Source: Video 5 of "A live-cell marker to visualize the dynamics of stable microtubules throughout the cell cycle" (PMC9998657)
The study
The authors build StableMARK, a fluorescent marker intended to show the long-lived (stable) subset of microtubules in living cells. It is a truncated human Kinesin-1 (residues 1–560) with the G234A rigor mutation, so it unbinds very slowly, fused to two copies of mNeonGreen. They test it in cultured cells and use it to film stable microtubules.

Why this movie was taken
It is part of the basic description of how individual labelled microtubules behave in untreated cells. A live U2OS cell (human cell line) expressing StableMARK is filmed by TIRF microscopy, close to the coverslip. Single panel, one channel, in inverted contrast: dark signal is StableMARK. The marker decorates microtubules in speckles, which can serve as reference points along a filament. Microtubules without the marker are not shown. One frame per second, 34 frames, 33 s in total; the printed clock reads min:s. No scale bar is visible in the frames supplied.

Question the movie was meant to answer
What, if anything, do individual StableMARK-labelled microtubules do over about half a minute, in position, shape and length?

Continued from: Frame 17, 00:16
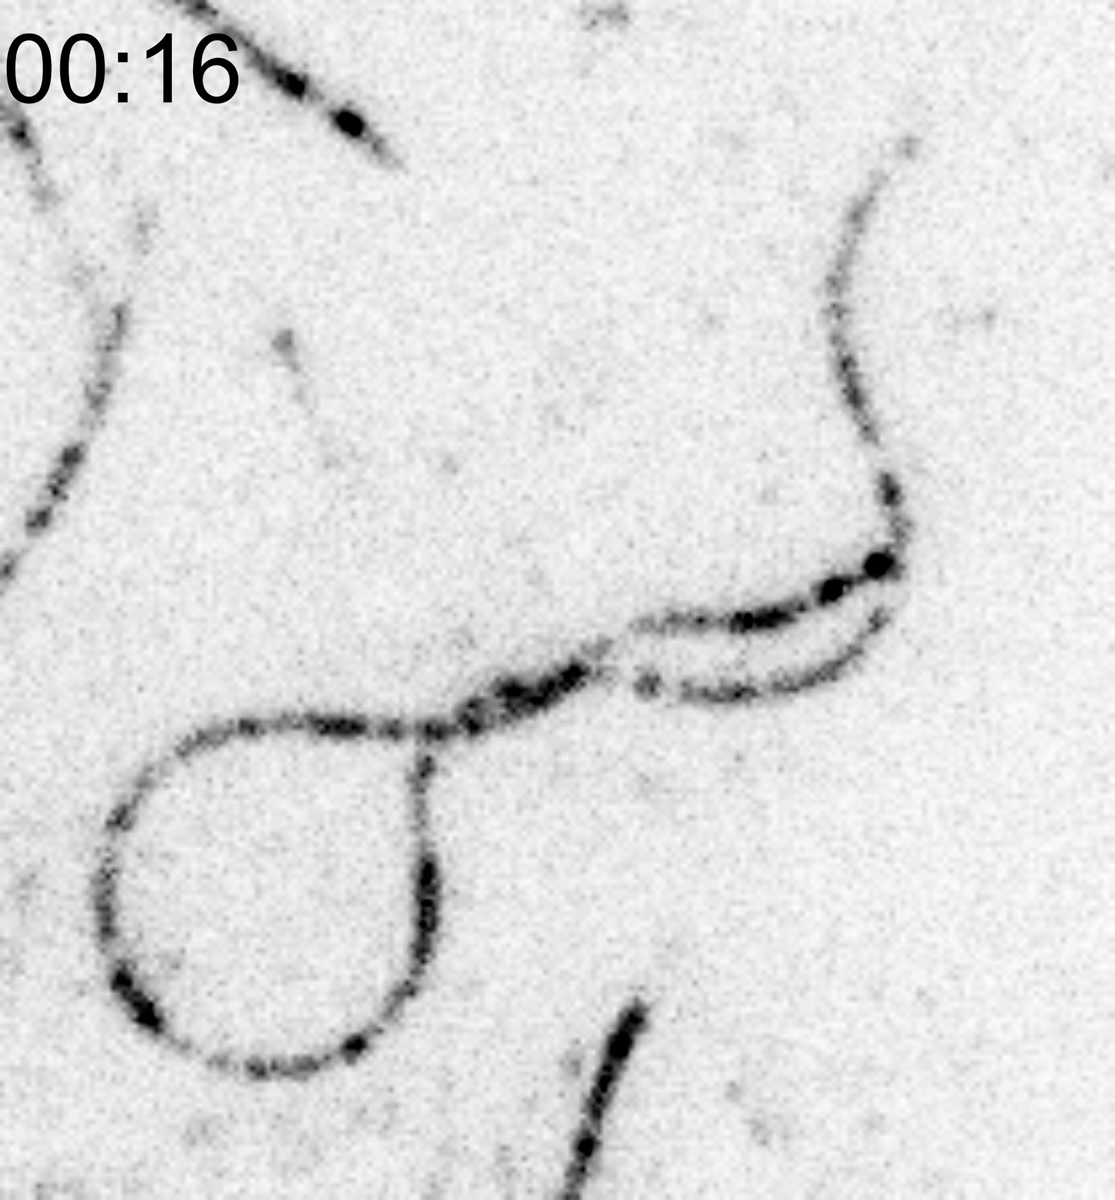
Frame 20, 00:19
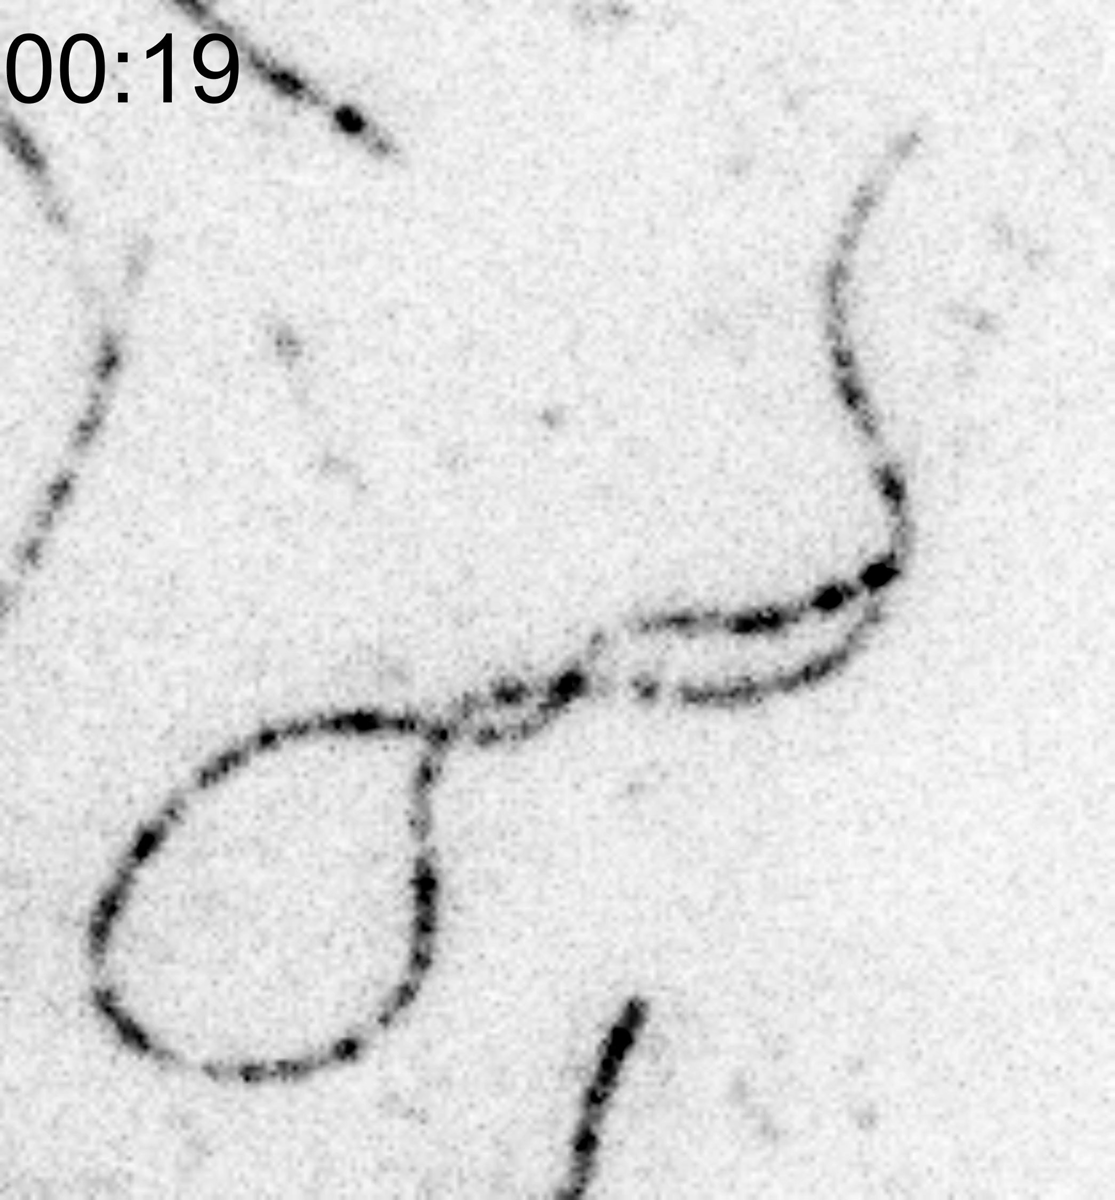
The sliding microtubule keeps feeding lattice through the neck for about one second, then jams. In that second the outer-arm StableMARK patch moves toward the neck, while the tip only shifts slightly toward the returning arm at the S-shaped microtubule's bend, then holds. The overlap opens into two strands around a small gap just past the neck. Lattice delivered behind a hindered tip probably bows out there, which supports compression as the cause.

Over the next two seconds the patch barely advances, yet the outer arm flattens and the loop's far side sharpens into a corner. Free elastic recoil should spread curvature, not concentrate it, so recoil alone no longer suffices. An unseen attachment or motor may hold or pull the far corner, keeping the outer arm taut. The returning arm and the loop's base stay nearly still.

Among the crossing filaments, one patch that had retreated now advances toward the crossing, and its partner straightens. Reversals are therefore not unique to the loop.

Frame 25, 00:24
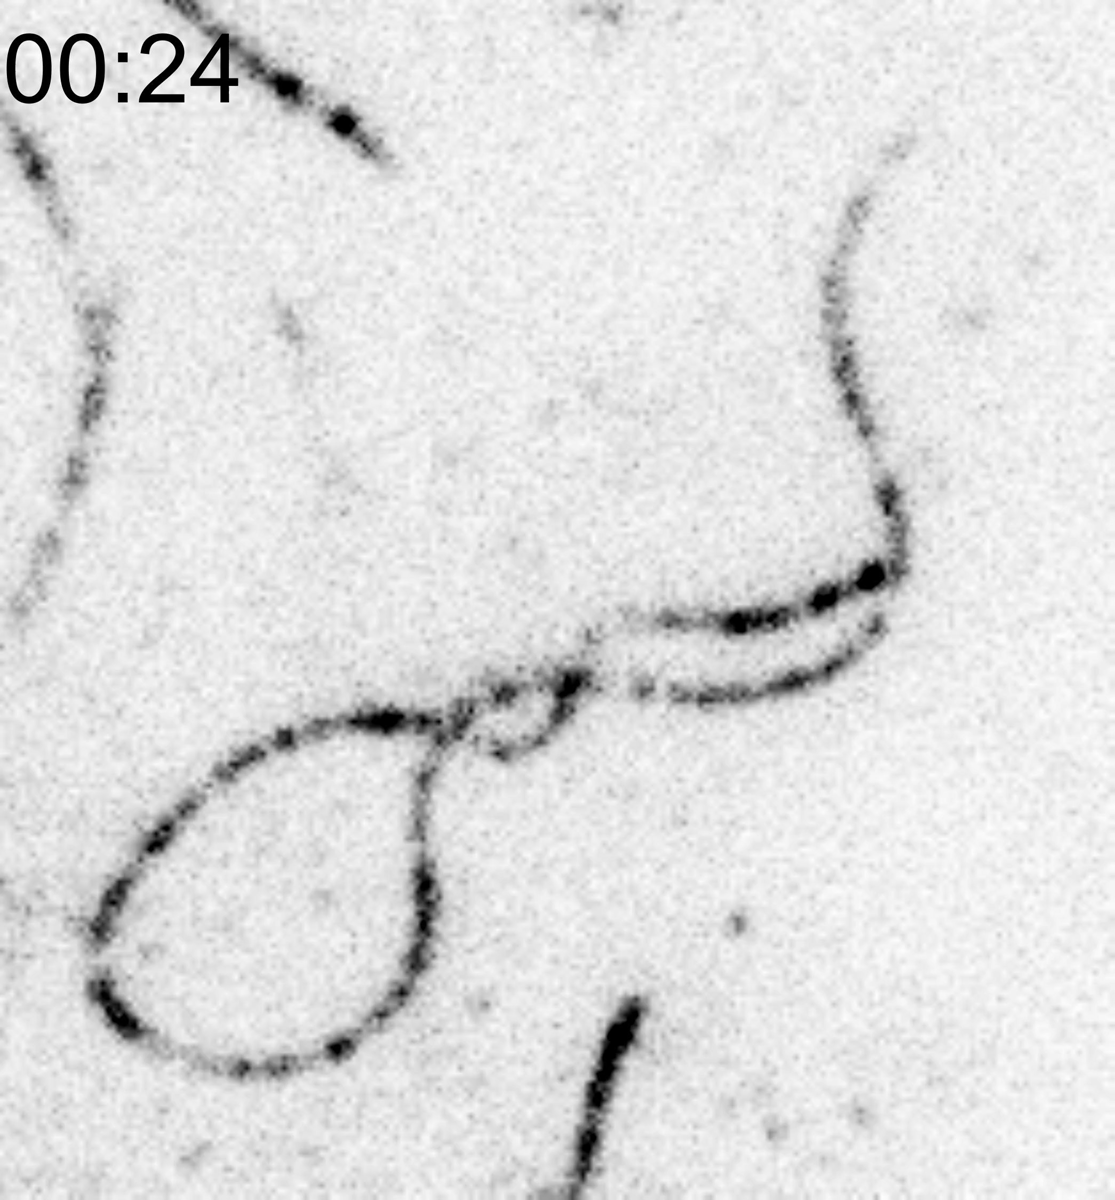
The outer arm is still being drawn through the neck, but slowly, while the loop's far corner hardly yields. The outer-arm StableMARK patch and the speckles behind it creep toward the neck and the arm straightens, whereas the loop's base and returning side barely shift. The corner tightens a little further, though it remains gentler than the shoulder that buckled between about 5 and 10 s, so bending here is concentrated but not extreme for this filament. In the last second a clear gap in label stands out at the corner. The same stretch of lattice was already weakly labelled in the first frames, when it lay elsewhere on the curve, so sparse marker carried into the bend explains the gap better than a break.

Past the neck, the small side loop bows out further while the heavily labelled tip slips slightly back. Incoming lattice is therefore stored as a secondary buckle, supporting compression against a hindered end.

Among the crossing filaments, the lower strand swings sideways within about a second and dims by 21 s, then partly returns as a smooth arc, probably after briefly leaving the coverslip layer. That suggests transient sideways force. Its upper end, which had been drawing back, is no longer visible beyond the crossing; withdrawal, lifting out of the TIRF layer and shortening cannot be told apart there.

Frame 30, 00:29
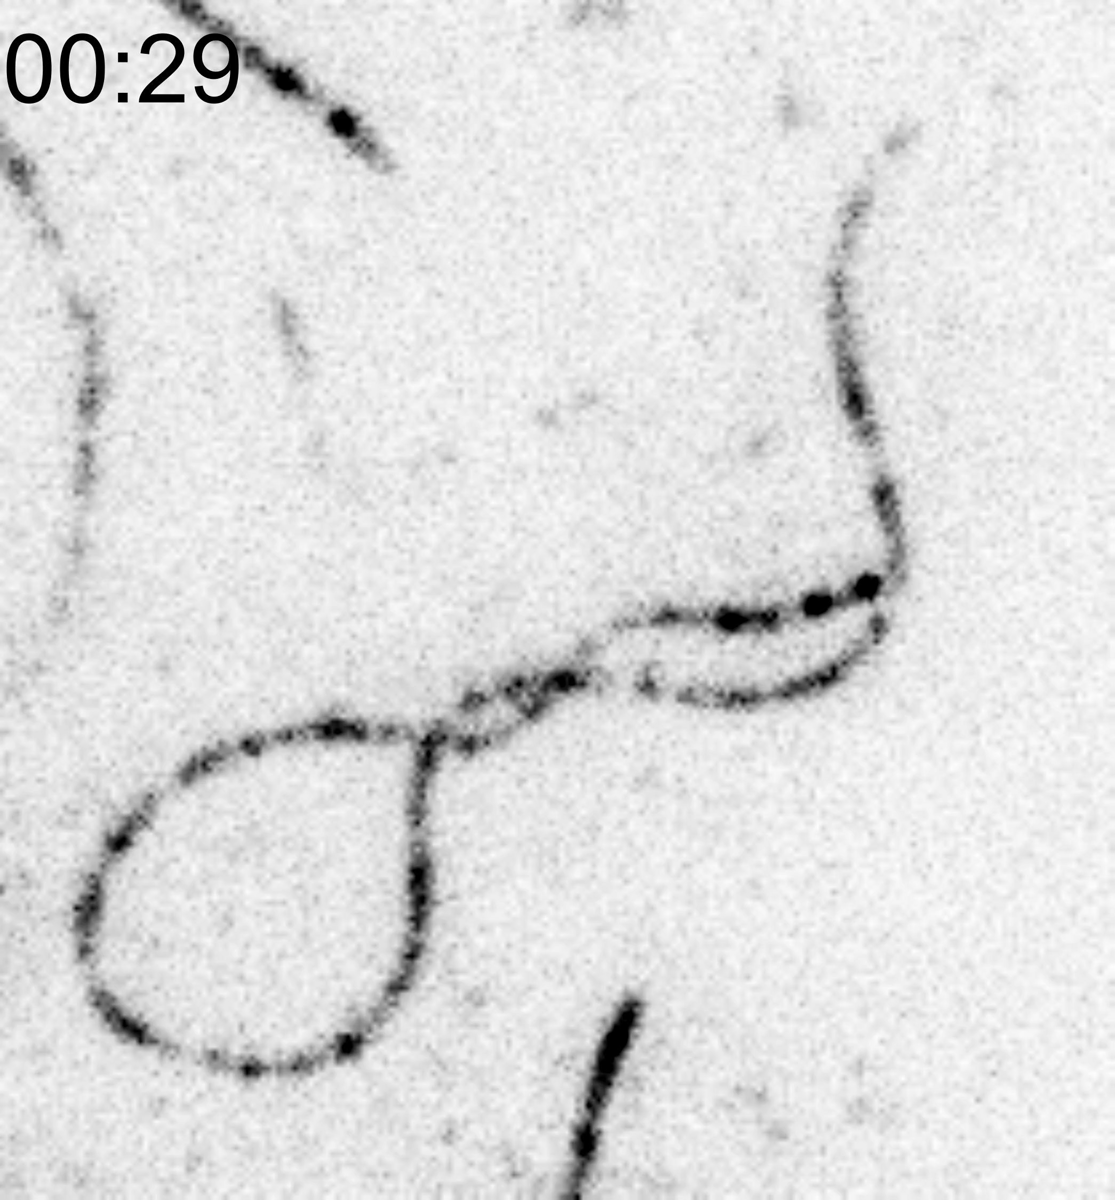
The looped microtubule first holds, then abruptly releases stored lattice back into the loop. For four seconds the outer-arm StableMARK patch stays at the neck and the far corner softens only slightly, so forces along the filament are nearly balanced. The gap in label at the corner narrows within a second or two and the two sides stay joined, as expected for a sparsely marked stretch of intact lattice.

In the last second the patch and the speckles behind it jump back from the neck, the loop gains about 6% of its traced contour, the outer arm and far side bow outward, and the side buckle past the neck collapses against its neighbouring strand. The tip slips back by only about a quarter as much, so most of the returned lattice probably came from that buckle. This supports the buckle being a compressed reserve, released when resistance at the neck or pull through it dropped; a motor letting go or reversing is also possible.

The S-shaped microtubule barely changes, so the recoil is local.

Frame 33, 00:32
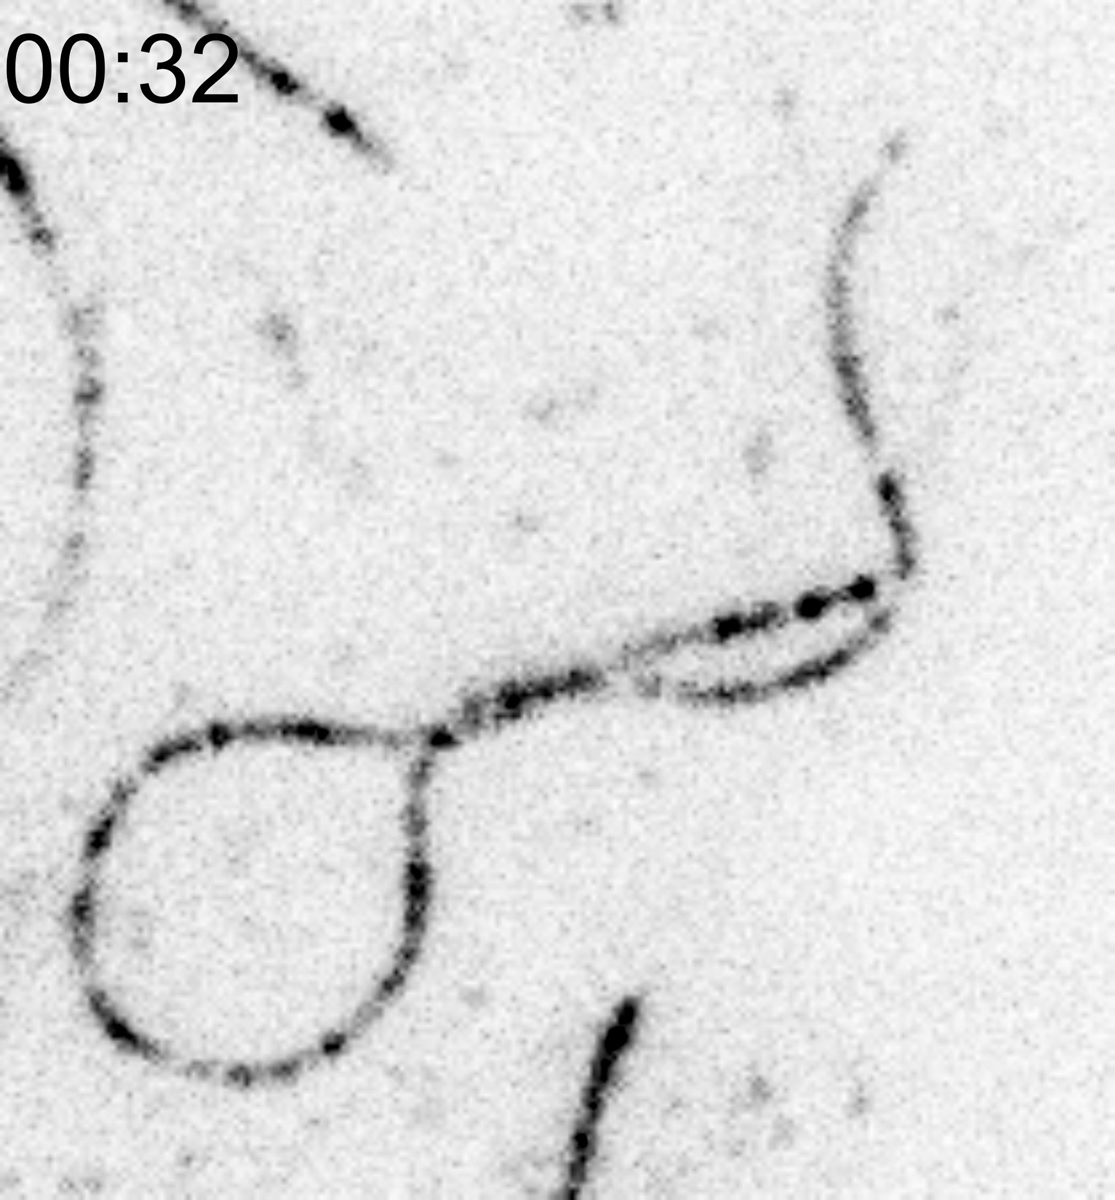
The looped microtubule keeps recoiling, drawing the last slack from the strand past the neck back into the loop. The outer-arm StableMARK patch barely moves in the first second, then backs away from the neck in each of the next two. The far side bulges outward and a shoulder forms on the outer arm. The two strands at the overlap close up, and in the last second the bowed strand behind the tip straightens. Its tip speckles hardly shift and keep their spacing, so the lattice is redistributed rather than lost.

Elastic unbending could drive this, but the renewed shoulder suggests that motors or resistance in the loop also act. The tip may be held near the S-shaped microtubule, though friction would look similar.

The S-shaped filament and the straight, two-speckled one stay nearly still. Over 32 s, these stable microtubules slide, buckle and reverse locally, without clear growth or shortening.

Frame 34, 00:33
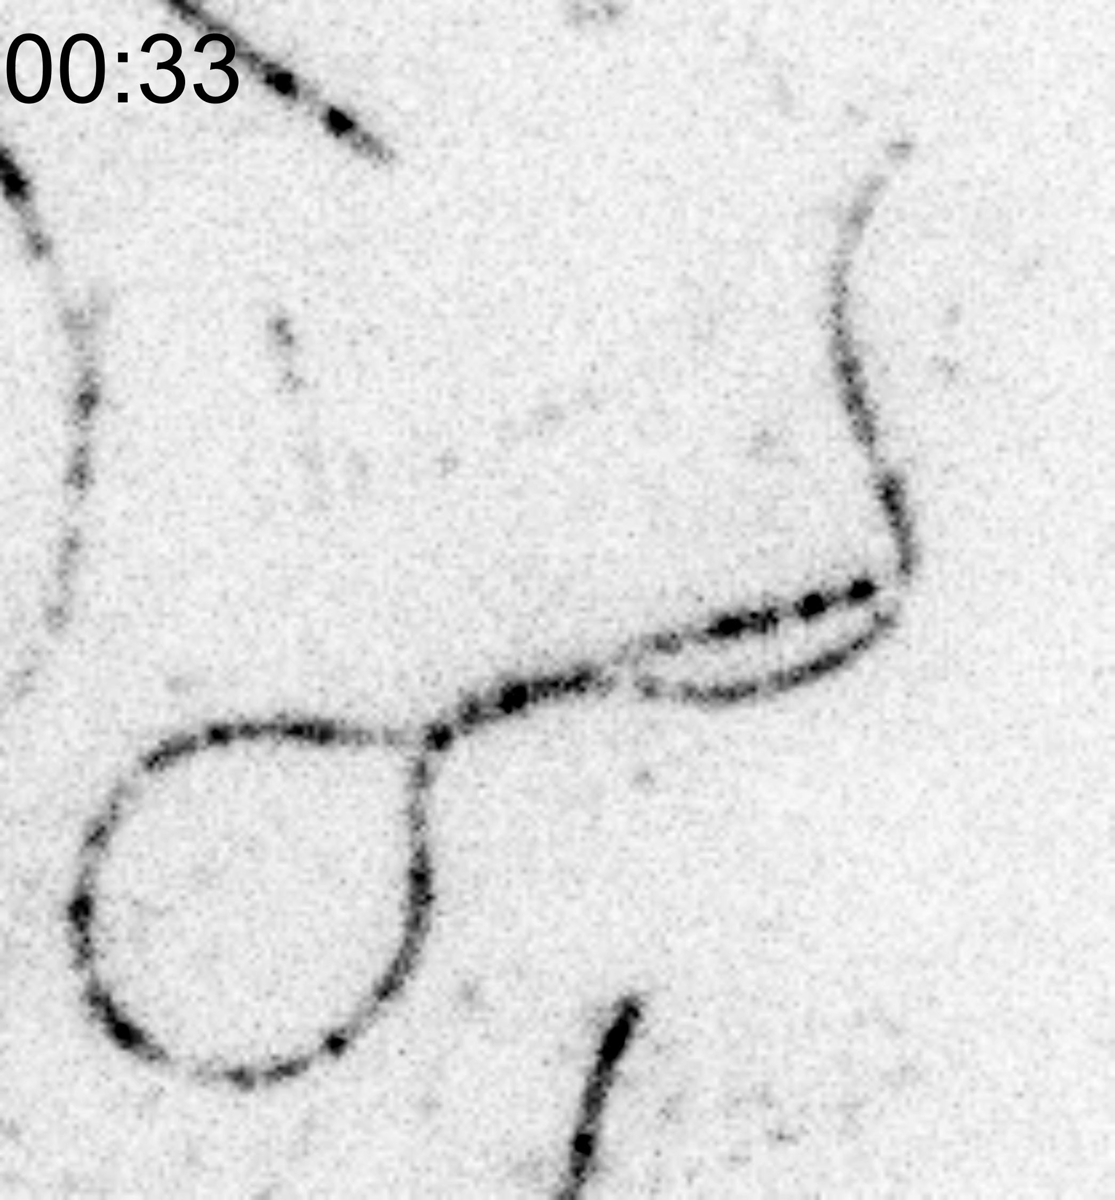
The looped microtubule pauses after its recoil. The StableMARK patch on the outer arm, the neck and the tip speckles all nearly hold position, and the loop keeps its rounded shape and shoulder. The strand behind the tip was already straight, so little slack remains to feed the loop. Elastic force is now probably balanced by resistance at the neck and tip. Earlier one-second holds ended in renewed sliding, so this may not be a settled state.

One speckle on the loop's far side fades while its neighbours stay put. Brief lifting within the TIRF layer or signal fluctuation explains this better than loss of lattice.

The S-shaped microtubule and the straight, two-speckled one also stay nearly still. Over the 33 s, the sliding filament's contour from its tip to a speckle at the loop's base stays constant to within about 3%, so it shows no detectable growth or shortening while it slides, bends and reverses. The crossing filament whose upper end vanished remains unresolved. Stability here means a persistent polymer, not a motionless one. The force generators remain unseen, and motors are still an inference.

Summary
Stable microtubules are persistent polymers that outside forces can still move. StableMARK, a rigor kinesin-1, stays on the lattice, so its speckles report whether a filament slides or changes length. From about 2 to 5 s the far end of the looped microtubule moved toward the neck while the amount of lattice in the loop stayed nearly constant, so the outer arm buckled into a hump. By 7 s the free end had slid backward and lattice entered the loop. It then reversed. Between about 9 and 16 s, lattice passed out through the loop's neck and the end advanced to the S-shaped microtubule. There it was hindered, so by 24 s incoming lattice bowed into a side buckle while the loop's far side tightened into a corner. The filament nearly held until 28 s; in the next second the side buckle collapsed and lattice jumped back into the loop, continuing more slowly to 32 s, followed by a pause at 33 s. The returning arm and the S-shaped microtubule moved far less throughout, so the forces were local. Motors, crosslinks, friction and bending elasticity probably combined to produce this, but none of the force generators was visible.

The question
The movie answers this clearly for position and shape, and partly for length. Individual microtubules slide along their axis, buckle, straighten and reverse within seconds, while others barely move. The frames at 0, 7, 16, 24 and 33 s show this best: the looped microtubule's tip retreats, advances and slips back, and its loop changes form. Its contour from the tip to a speckle at the loop's base stays constant to within about 3%, and speckles behind the tip keep their spacing. The straight microtubule's two speckles also keep their spacing as it slides forward and then back. These filaments therefore move by sliding, without detectable growth or shortening. Length is only partly answered because several filaments leave the field or the TIRF layer, one crossing filament's end disappears after about 20 s for an unresolved reason, and 33 s cannot reveal slow or rare events.

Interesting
1. The looped microtubule may slide against itself. If its returning arm continues into the S-shaped one, the overlap is antiparallel, and bridging motors could pay lattice in and out. In vitro, dynein crosslinks and slides antiparallel microtubules, and its motors pause and reverse in such overlaps (PMC3762337). The sliding is clear, but continuity and motors are uncertain. Tracing the filament with a uniform tubulin label and acutely inhibiting dynein or kinesins would test this.

2. This lattice probably tolerates strong, changing bends. Its sharpest bend is the shoulder at about 5 to 10 s, tighter than the far corner at 24 s, and both relax without separation. The label gap at the corner marks a stretch already weakly labelled at the start. In gliding assays, microtubules break most often when the tip is pinned and strongly bent (PMC9719553), so survival behind a hindered tip is notable. I am fairly confident it did not break, but not that it was undamaged. Dual tubulin and StableMARK imaging, with a tubulin-incorporation assay for repair, could test this. Varying marker levels would show whether StableMARK itself alters this tolerance.

3. One arm slides while the other largely stays put, suggesting uneven anchoring along the filament. The first buckle also seems to start from a force at the loop's far end, not from its tip. Confidence is moderate, since friction could also hold the quiet arm. Co-imaging of intermediate filaments, actin and organelles, or laser cutting at the neck, could reveal the attachments.

